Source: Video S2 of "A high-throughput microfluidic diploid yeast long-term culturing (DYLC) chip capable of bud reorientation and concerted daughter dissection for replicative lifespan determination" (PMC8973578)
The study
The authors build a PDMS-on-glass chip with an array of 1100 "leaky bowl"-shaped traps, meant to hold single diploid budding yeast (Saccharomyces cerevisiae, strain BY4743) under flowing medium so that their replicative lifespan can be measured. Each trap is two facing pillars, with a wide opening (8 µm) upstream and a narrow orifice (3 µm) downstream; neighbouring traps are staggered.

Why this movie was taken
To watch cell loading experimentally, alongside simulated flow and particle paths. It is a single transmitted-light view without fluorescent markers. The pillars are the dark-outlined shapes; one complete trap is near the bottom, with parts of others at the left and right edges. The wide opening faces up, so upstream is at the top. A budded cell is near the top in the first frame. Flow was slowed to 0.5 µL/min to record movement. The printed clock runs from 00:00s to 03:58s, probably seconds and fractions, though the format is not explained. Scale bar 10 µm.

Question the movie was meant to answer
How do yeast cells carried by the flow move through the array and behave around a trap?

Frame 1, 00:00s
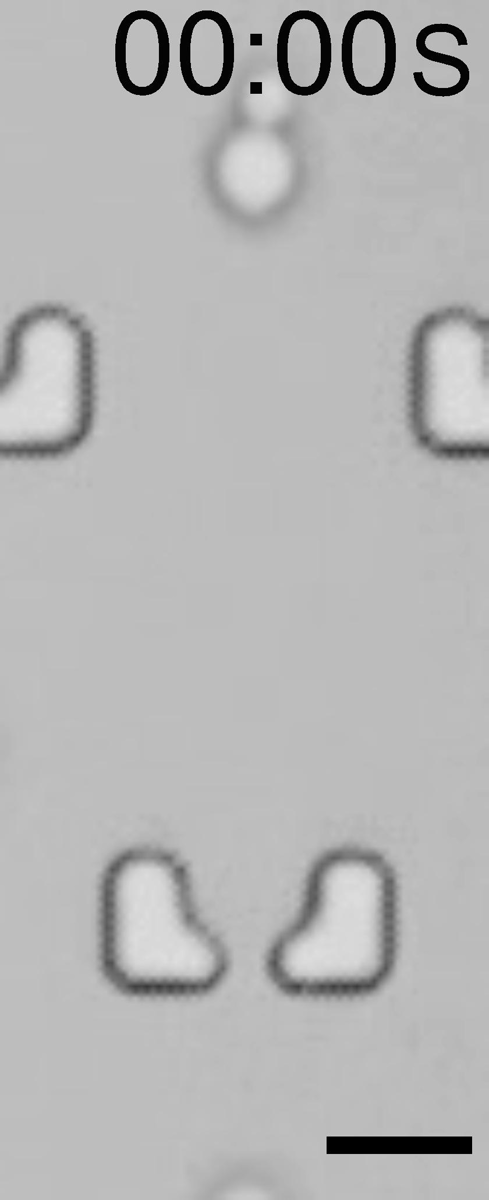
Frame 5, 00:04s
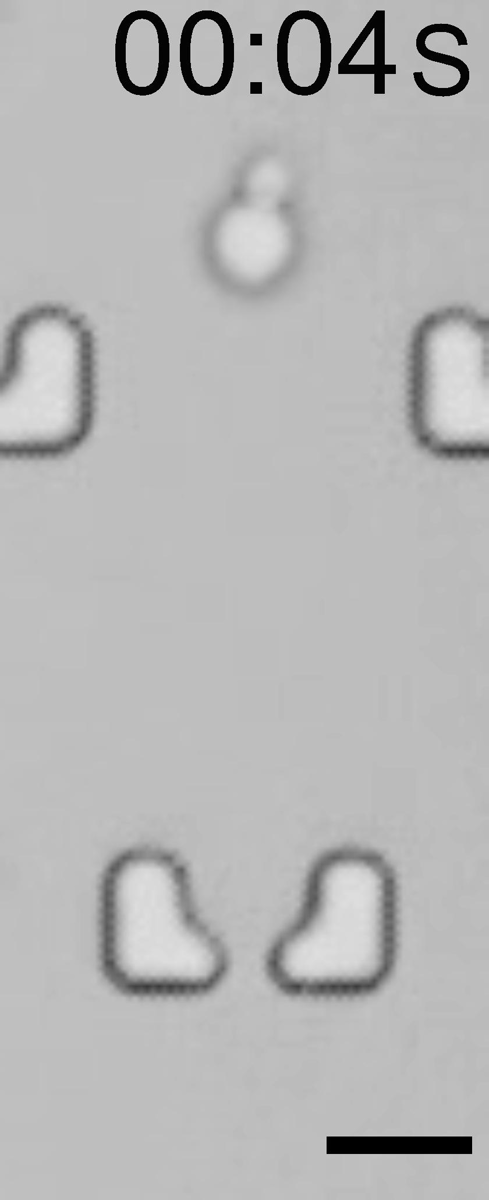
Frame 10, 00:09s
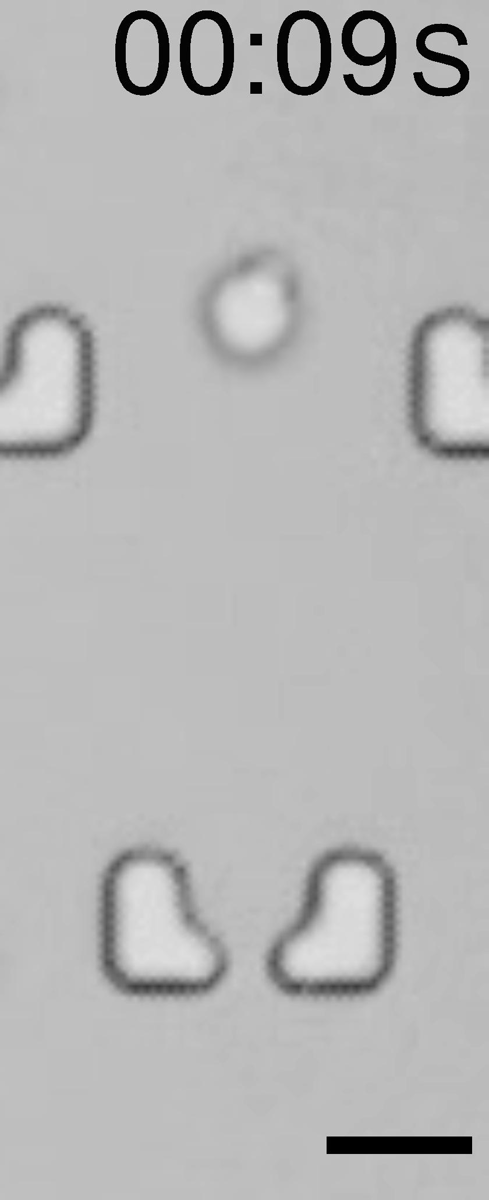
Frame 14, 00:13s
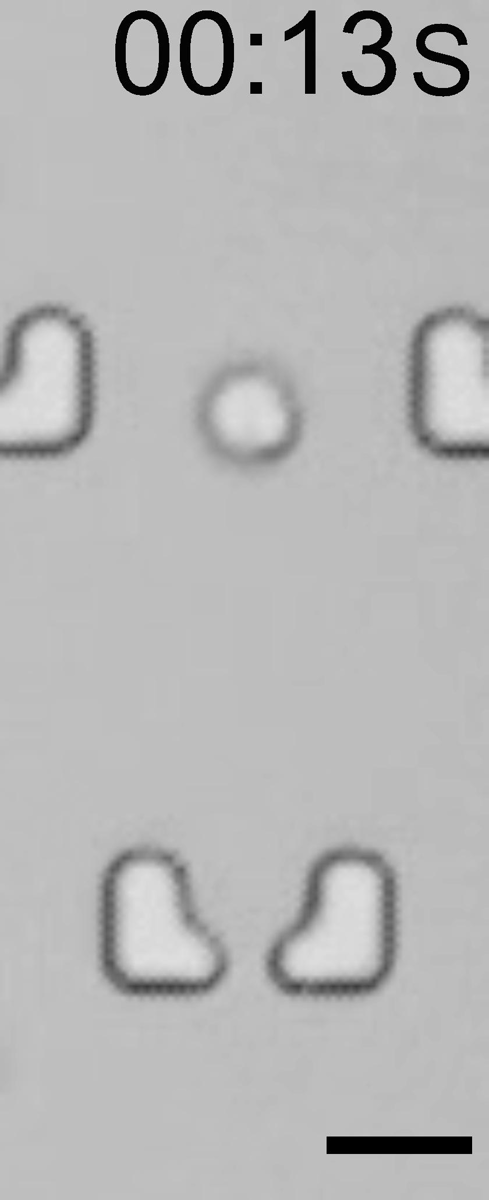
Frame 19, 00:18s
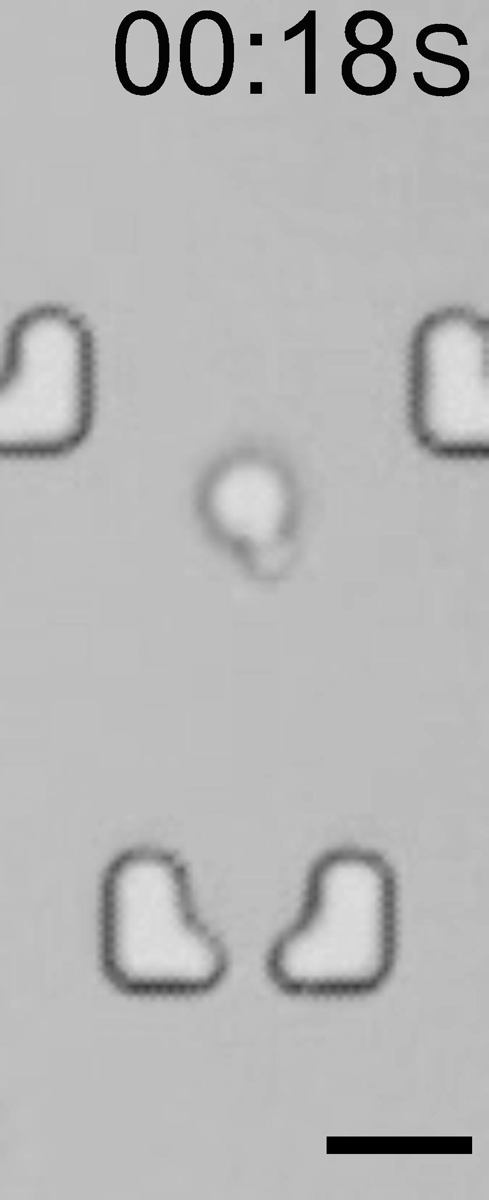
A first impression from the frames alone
The pair's half turn over about 23 µm of travel suggests it was almost rolling along the floor or ceiling. Seen: the bud goes from trailing, through hidden behind or in front of the mother, to leading over about 23 µm of travel. The two later budded pairs turn mainly in the image plane and show no such full flip in depth, although they move faster. Established: a body in simple shear near a wall rotates at about half the shear rate, and its speed is roughly shear rate times height. Inference: a half turn per 23 µm puts the mother's centre about 3–4 µm from a wall, close to her own radius. Near-wall travel would also explain why this pair was the slowest. Capture could therefore favour slow, wall-hugging cells, a depth effect that a plan-view lane analysis misses.

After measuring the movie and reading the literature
Budded yeast tumbles end over end before capture
One budded yeast cell drifting toward a trap turned end over end through the depth of a very shallow channel, much as shear flow would turn it, but the movie cannot show its height or that height made it slower or easier to catch.

One of three budded pairs in this movie, the first, turns end over end through the depth of the channel. Fitted separately, its bud moves from 3.67 µm behind the mother to 3.76 µm ahead between frames 5 and 23, with little sideways change, while its contrast falls and recovers. The axis is therefore sideways and horizontal. The reader's 'half turn over 23 µm' is too large: the turn is about 100-120 degrees, stable when any one picture is left out. The contrast with the other pairs is overstated: pair 2 also swings in depth and pair 3 stays tilted for about 53 µm, although neither flips fully.

What is untested comes first for the interpretation. Height was never calibrated, flow was not marked and only one capture was seen, so height, slowness and capture cannot be linked here. What can be said is that the turn looks like shear turning of an elongated body, quick across the flow and slow along it. The traps and the simulated channel are 8 µm high, so the reader's 3-4 µm is near mid-depth, where shear vanishes. A parabolic profile gives about 2.7-3.1 µm against a 2.7 µm mother radius. Near-wall travel thus remains possible, but the formula neglects confinement, and any such cell lies within about 1.3 µm of mid-depth.

Several measurements go against the reading. No further turning is resolved after frame 32. The fit prefers an unrealistically long body if left free, so the distance per half turn is uncertain. An unbudded cell as bright as pair 1 moved about three times farther per picture. Inferred depth spans sometimes exceed the channel, so whether pair 3 was wedged cannot be told, and pair 2, with a bud like pair 1's, did not flip. Pair 1 was the slowest, but changing flow or lane could explain that. It was also the only cell centred on a trap still empty, which is enough to explain its capture.

The authors already say this cell rotated as it flowed to the trap, and Fig. S1 shows a similar turn in depth for a trapped cell. Their particle tracing is mid-plane, with 1 µm tracers. Shear turning is textbook; confined dumbbells are known to end larger end upstream, by turning in plane. What is left as new is the axis and rate of one drifting turn. Fast z-stacks of many budded cells during loading would test whether height or bud size matters.

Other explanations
1. Clearance decides who can flip (about 30%, compatible with the main explanation). Pair 3's bud is larger (2.0 versus 1.3-1.8 µm) and it did not flip (1 of 1 larger-bud pair). Against: inferred depth spans run from 7.5 to 9.1 µm for pair 3 and 8.1 to 8.5 for pair 1, some beyond the 8 µm gap, so error is about 1 µm and wedging cannot be told; and pair 2, with a bud like pair 1's, did not flip.
2. Pair 1 was slow because flow changed (about 50%). For: later cells are mostly faster; equally bright cell 4 was about three times faster. An ideal parabolic profile gives only about 11% speed difference between 2.7 and 4 µm (inference). Against: the last oval was slower again; no flow marker; lanes differ.
3. Slow through near-contact with a wall (about 35%): needs a very thin gap; not measurable here.
4. Dumbbell alignment, larger end upstream (about 10%): final pose matches in 1 pair, but that turn is in plane.
5. Capture favours wall-hugging cells (about 5%): n=1, and this cell alone was centred on a trap still empty (x 17.1-17.5 µm). Lane and occupancy suffice.
6. Repeated or interpolated frames (under 3%): held pictures are identical, and position and focus change coherently between them.

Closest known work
Nearest: PMC8973578 (source, opened) reports that this very cell rotated while flowing, and Fig. S1 models a similar flip in depth inside a trap. Left as new: the axis and rate of the drifting turn, in one pair.
PMC8000912 (opened, passages): shear makes elongated particles rotate periodically, fastest across the flow; holds in Poiseuille flow far from walls, and confinement ratios above about 0.32 matter. Same mechanism; no yeast pair in an 8 µm gap in the passages read.
PMC6394751 (opened, passages): confined asymmetric dumbbells turn until the larger disk is upstream. Same final pose; turn is in plane.
PMC6632020 (opened, passages): height affects which channel particles enter. Same general idea; dual-depth channels, not traps.
PMC11657196 (opened, passages): yeast lifespan chip, 7-8 µm moulds, loading occupancy; no cell height in the passages read.
PMC5082759 (not opened, search entry only): shear reorients E. coli near a surface.

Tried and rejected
'Half turn in 23 µm': measured 100-120 degrees. Simple-shear height: the fitted rate puts it past mid-depth, so inapplicable. Brightness as predictor of speed: contradicted by cell 4. Depth span as a test of wedging: some values exceed the channel, so uninformative; the earlier estimate of about 8 µm was too exact. Free-aspect fit: reaches its bound, so half-turn length is uncertain. Absolute speed: clock format unexplained; nominal mean flow is 1.3 mm/s. Blob tracking of pair 1 was biased by the trapped cell in the background and replaced by fits. Ten-search limit used; no direct match found among openly licensed papers.

